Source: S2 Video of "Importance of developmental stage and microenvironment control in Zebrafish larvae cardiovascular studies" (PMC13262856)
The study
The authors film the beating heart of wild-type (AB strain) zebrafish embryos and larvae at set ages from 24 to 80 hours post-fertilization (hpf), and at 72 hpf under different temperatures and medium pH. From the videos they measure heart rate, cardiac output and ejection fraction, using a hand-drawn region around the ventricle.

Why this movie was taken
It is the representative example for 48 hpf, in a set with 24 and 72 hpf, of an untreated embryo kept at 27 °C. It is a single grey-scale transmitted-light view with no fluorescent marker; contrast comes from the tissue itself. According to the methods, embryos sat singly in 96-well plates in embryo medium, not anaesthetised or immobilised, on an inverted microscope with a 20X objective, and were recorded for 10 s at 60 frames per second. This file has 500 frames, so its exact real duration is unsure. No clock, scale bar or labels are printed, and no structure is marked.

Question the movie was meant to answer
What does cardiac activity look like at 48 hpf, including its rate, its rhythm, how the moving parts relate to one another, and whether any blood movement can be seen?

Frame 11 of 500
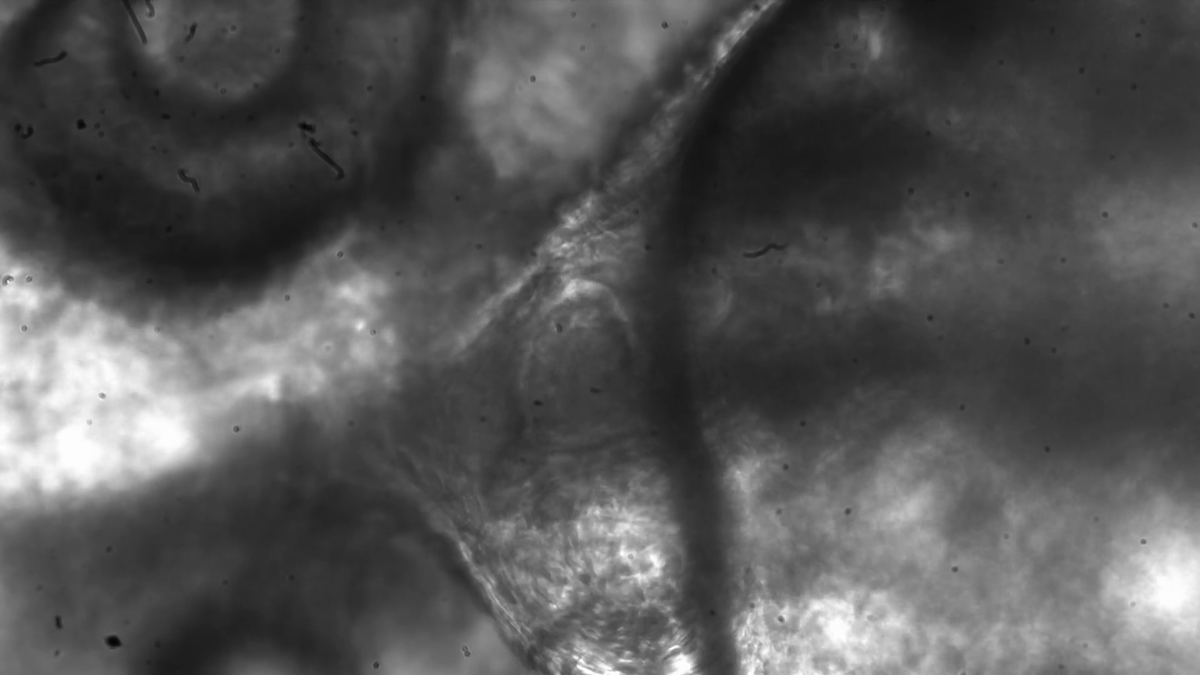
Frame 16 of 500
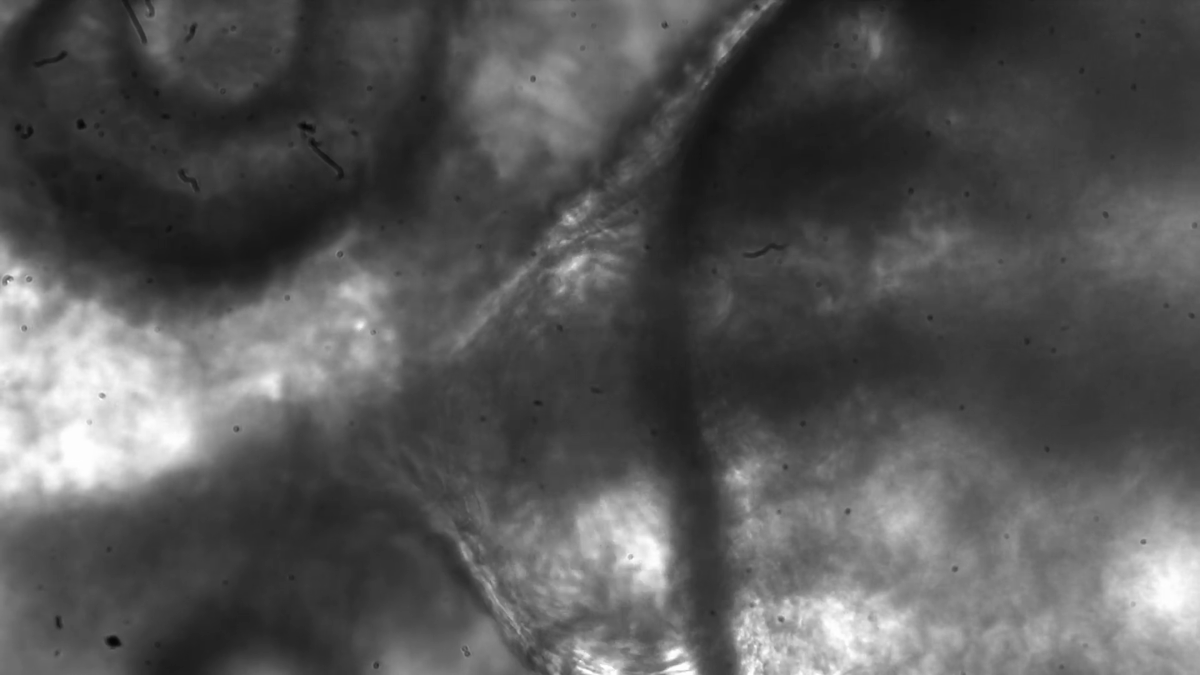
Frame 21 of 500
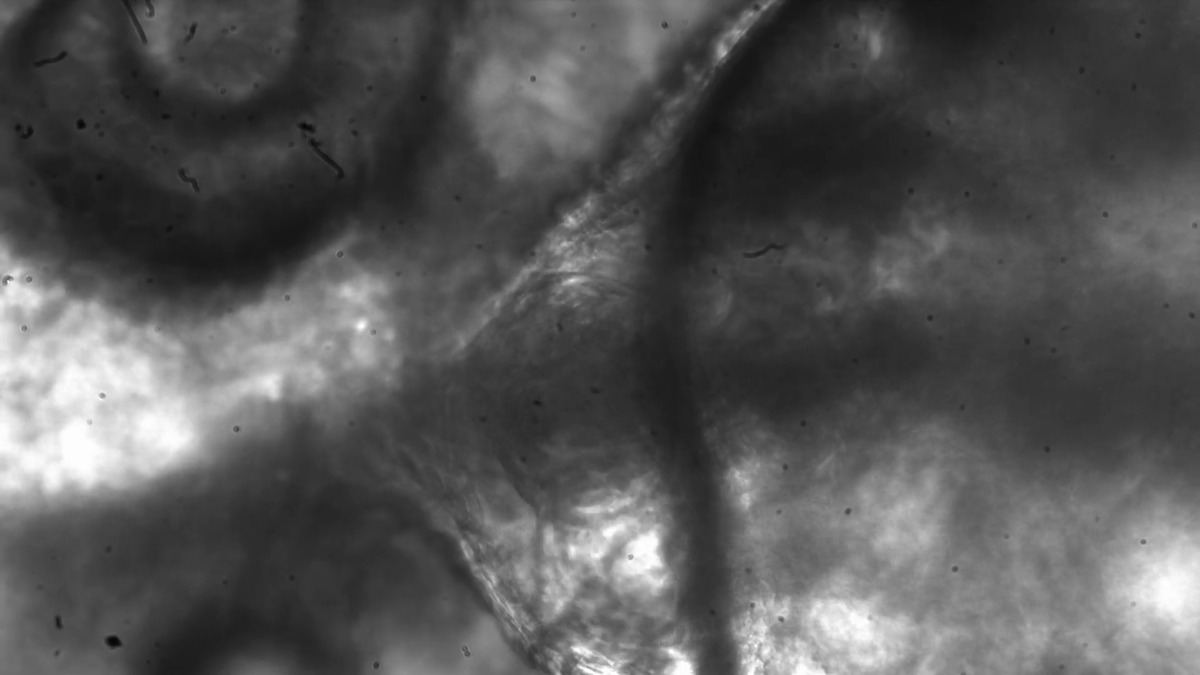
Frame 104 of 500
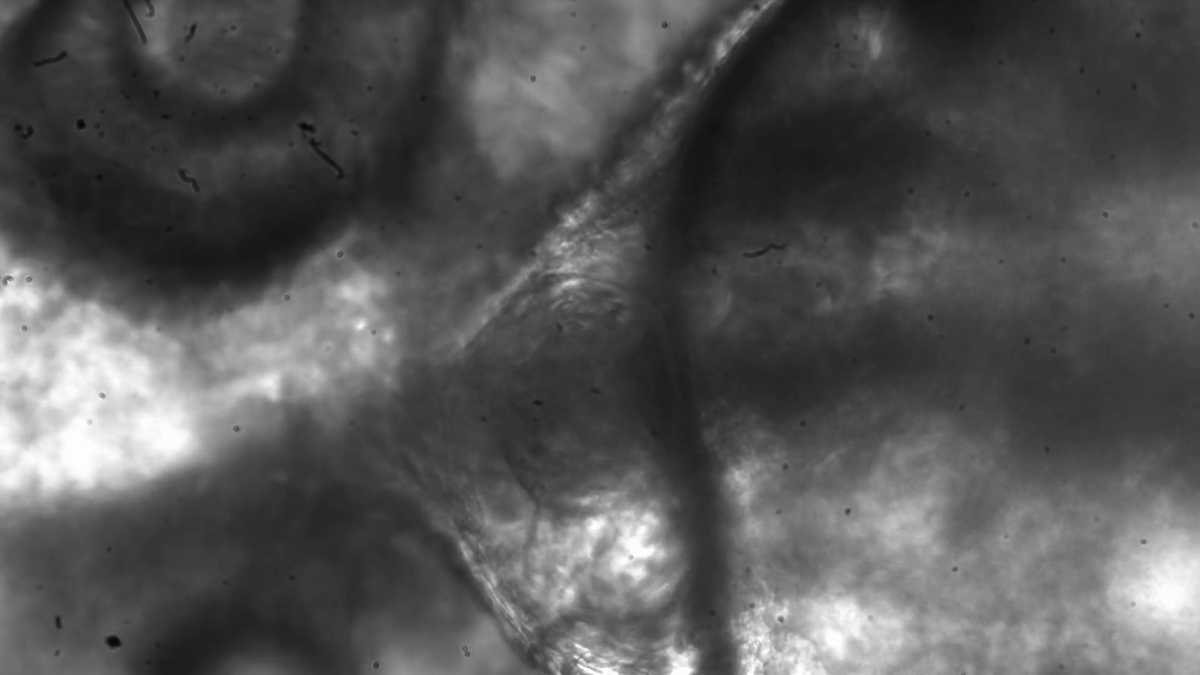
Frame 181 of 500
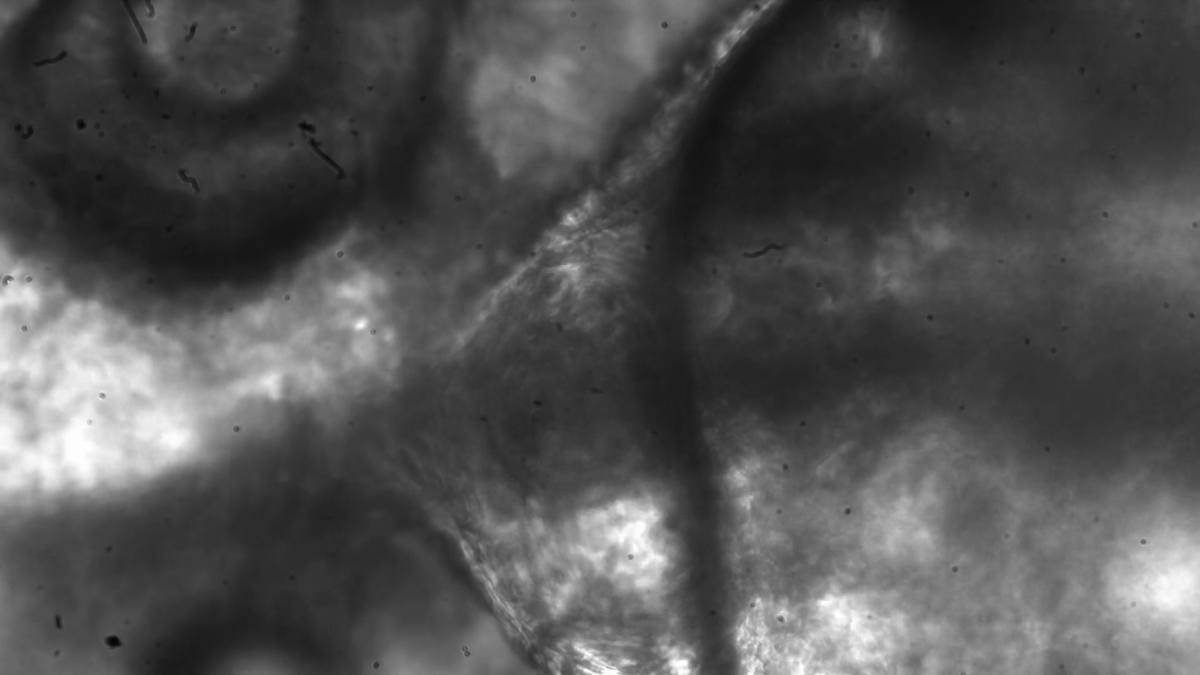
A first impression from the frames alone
The atrioventricular junction keeps travelling into the ventricle after the ventricle has stopped narrowing. Seen: sampled frames sorted by beat phase (20.4-frame period) form a consistent order. About 8-9 frames after full diastole (29, 172, 457) the line is slanted and lies near the atrium. At about 10 (214, 357, 500) it is further in, and at about 12-14 (115, 157, 400, 442) it is furthest in. By eye, this late travel is about a tenth of the close-up height. It occurs during the roughly 7-frame interval that the notes call a hold. The kymograph agrees: thin dark lines rise obliquely from the atrial border into the ventricular region on every beat. Their return is far less obvious, apart from a U-shaped turning point near the atrial border. Inference: the junction may be a sustained piston that helps the atrium fill throughout ventricular systole. Alternatively, a narrowing travels along the canal, or the whole ventricle is pushed by the filling atrium. From established knowledge, base-ward or apex-ward motion of the junction aids atrial filling in adult hearts. Whether it does so in a valveless 48 hpf heart is not settled by this movie.

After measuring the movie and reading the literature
Heart base keeps moving after mid-ventricle stops narrowing
In one two-day-old zebrafish embryo, on nearly every heartbeat the border between the two chambers kept moving for about a tenth of a second after the middle of the ventricle stopped narrowing, first while the ventricle was still shortening and then while its far end moved away by a similar amount.

This is one embryo in one focal plane. Three tests the interpretation needs cannot be run here: volumetric imaging, a contraction signal, and arrest of the ventricle.

The heart beats regularly: 24 beats, 20.38±0.16 frames apart, which matches the caption's 147 bpm if the file runs at 50 fps. The body is still to within 0.2 px and no frames repeat.

The observation holds. A dark line rises from the atrial border into the ventricle, slowing until about phase +4 (frame 215 is phase 0), then drops back in about four frames. Tracked beat by beat without a guide path, it still advances from -2 to +1 in 23 of 24 beats and from 0 to +3 in 22 of 24, while a still-tissue control stays at zero.

Whether this comes after narrowing depends on where one looks. Mid-ventricular width is flat within about 2 px from -2 to +1. But near the base the ventricle still narrows by 12 px, and one level moving with the chamber narrows by 6 px. So the first reader's title holds for the middle of the ventricle only.

The travel has two parts. From -2 to +1 the line gains on the far arch: net shortening is positive in 23 of 24 beats, median 9.0 px unguided and 13.6 px guided. From 0 to +3 the arch retreats about as far as the line advances: no beat of 24 shortens by 5 px or more, and the unguided median is -2.5 px. That is the equal displacement named as refuting a piston, but only for the later part. It is not rigid: the left wall barely moves, the apical half widens by 16 px, and interior texture moves only 6-9 px.

My reading is that the base finishes contracting after the middle and apex, then the ventricle shifts away from the atrium as its far half re-expands. Cause is inferred. Atrial texture streams inward while the line rises, but its pooled speed dips at 0 and rises as the line slows, so a filling role is untested early and unlikely to explain the late part. A tilting wall may contribute, since the line flattens and moves unevenly.

The other two movies cannot test it. The source paper's analysis Methods, Results and both figures with 48 hpf data do not report it. The nearest paper opened already describes contraction spreading from the apex and strong motion near the canal at 3-5 dpf. What is left is a 48 hpf example with relative timing. Interest is modest.

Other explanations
1. Piston filling the atrium through the whole hold: about 0.1. For: atrial texture flows right to left while the line rises. Against: after 0 the arch moves equally; inflow speed peaks at -4 (10 px/frame), falls to 4 at 0 and rises to 6 at +2/+3 as the line slows. Inflow is pooled over beats in whole pixels, so there is no per-beat count. A piston role in the first half is untested.
2. Filling or early-contracting atrium pushes the ventricle: about 0.4 as driver of part (b) only. For: equal end displacements and the second inflow rise. Apical recoil fits as well. No test separates them here.
3. Narrowing wave along the canal: about 0.1. Against: on phase averages the line moves as a coherent oblique edge, patch correlation at least 0.92. The weaker single-beat correlation, 0.65, leaves room for it.
4. Focal section through a tilting or rotating wall: about 0.25 as a substantial contributor. For: single plane; the line flattens during travel and moves less on its right side. Against: interior texture also moves up. Not excluded.
5. Body motion, drift or file artefact: excluded (control patch).

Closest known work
PMC8284633 (opened, Results and Discussion): nearest. 3-5 dpf zebrafish, three-dimensional ventricular wall motion with blood cells; larger wall velocity toward the apex and atrioventricular canal, contraction spreading from the apex, relaxation rotating toward the atrium (segment data n=7). Same: canal-end motion and regional timing. Differs: later stage; in the passages read, no comparison of junction with far arch after mid-ventricle narrowing ends, and its relaxation order is not obviously the apical re-expansion seen here.
PMC7052588 (opened, passages): swine atrioventricular plane displacement; cites about 60% of human left ventricular stroke volume from longitudinal shortening. Adult, valved.
PMC3751826 (opened, passages): zebrafish wall motion and canal flow 20-120 hpf; backflow lessens at 40-50 hpf. No junction-versus-arch displacement in those passages.
PMC2291041 (opened, passages): single-line ventricular wall tracking at 2-5 dpf.
PMC8794269 (opened, passages): canal valve formation; no such measurement in the passages.
PMC5330030 and PMC6889516: search hits only, not opened.
Left as new: the junction/arch/width timing at 48 hpf, in one embryo.

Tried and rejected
Whole-window piston: not kept, because the arch moves as much as the junction after 0. Rigid shift of the whole ventricle: not kept (left wall still, apical half widens). My earlier claim that narrowing in general had ended by -2: narrowed to mid-ventricle, because the basal row still narrows by 12 px. Anchored per-beat counts were re-tested without an anchor; shortening fell from 13.6 to 9.0 px and the count from 24/24 to 23/24. First interior tracking was contaminated by fixed dirt specks (zero motion) and repeated with the fixed pattern removed. Tracks at x=230 after +1, x=200 before -4 and the arch at x=230 after 0 jump lines and were not used. Flow at +5 to +8 is probably aliased and was not interpreted.

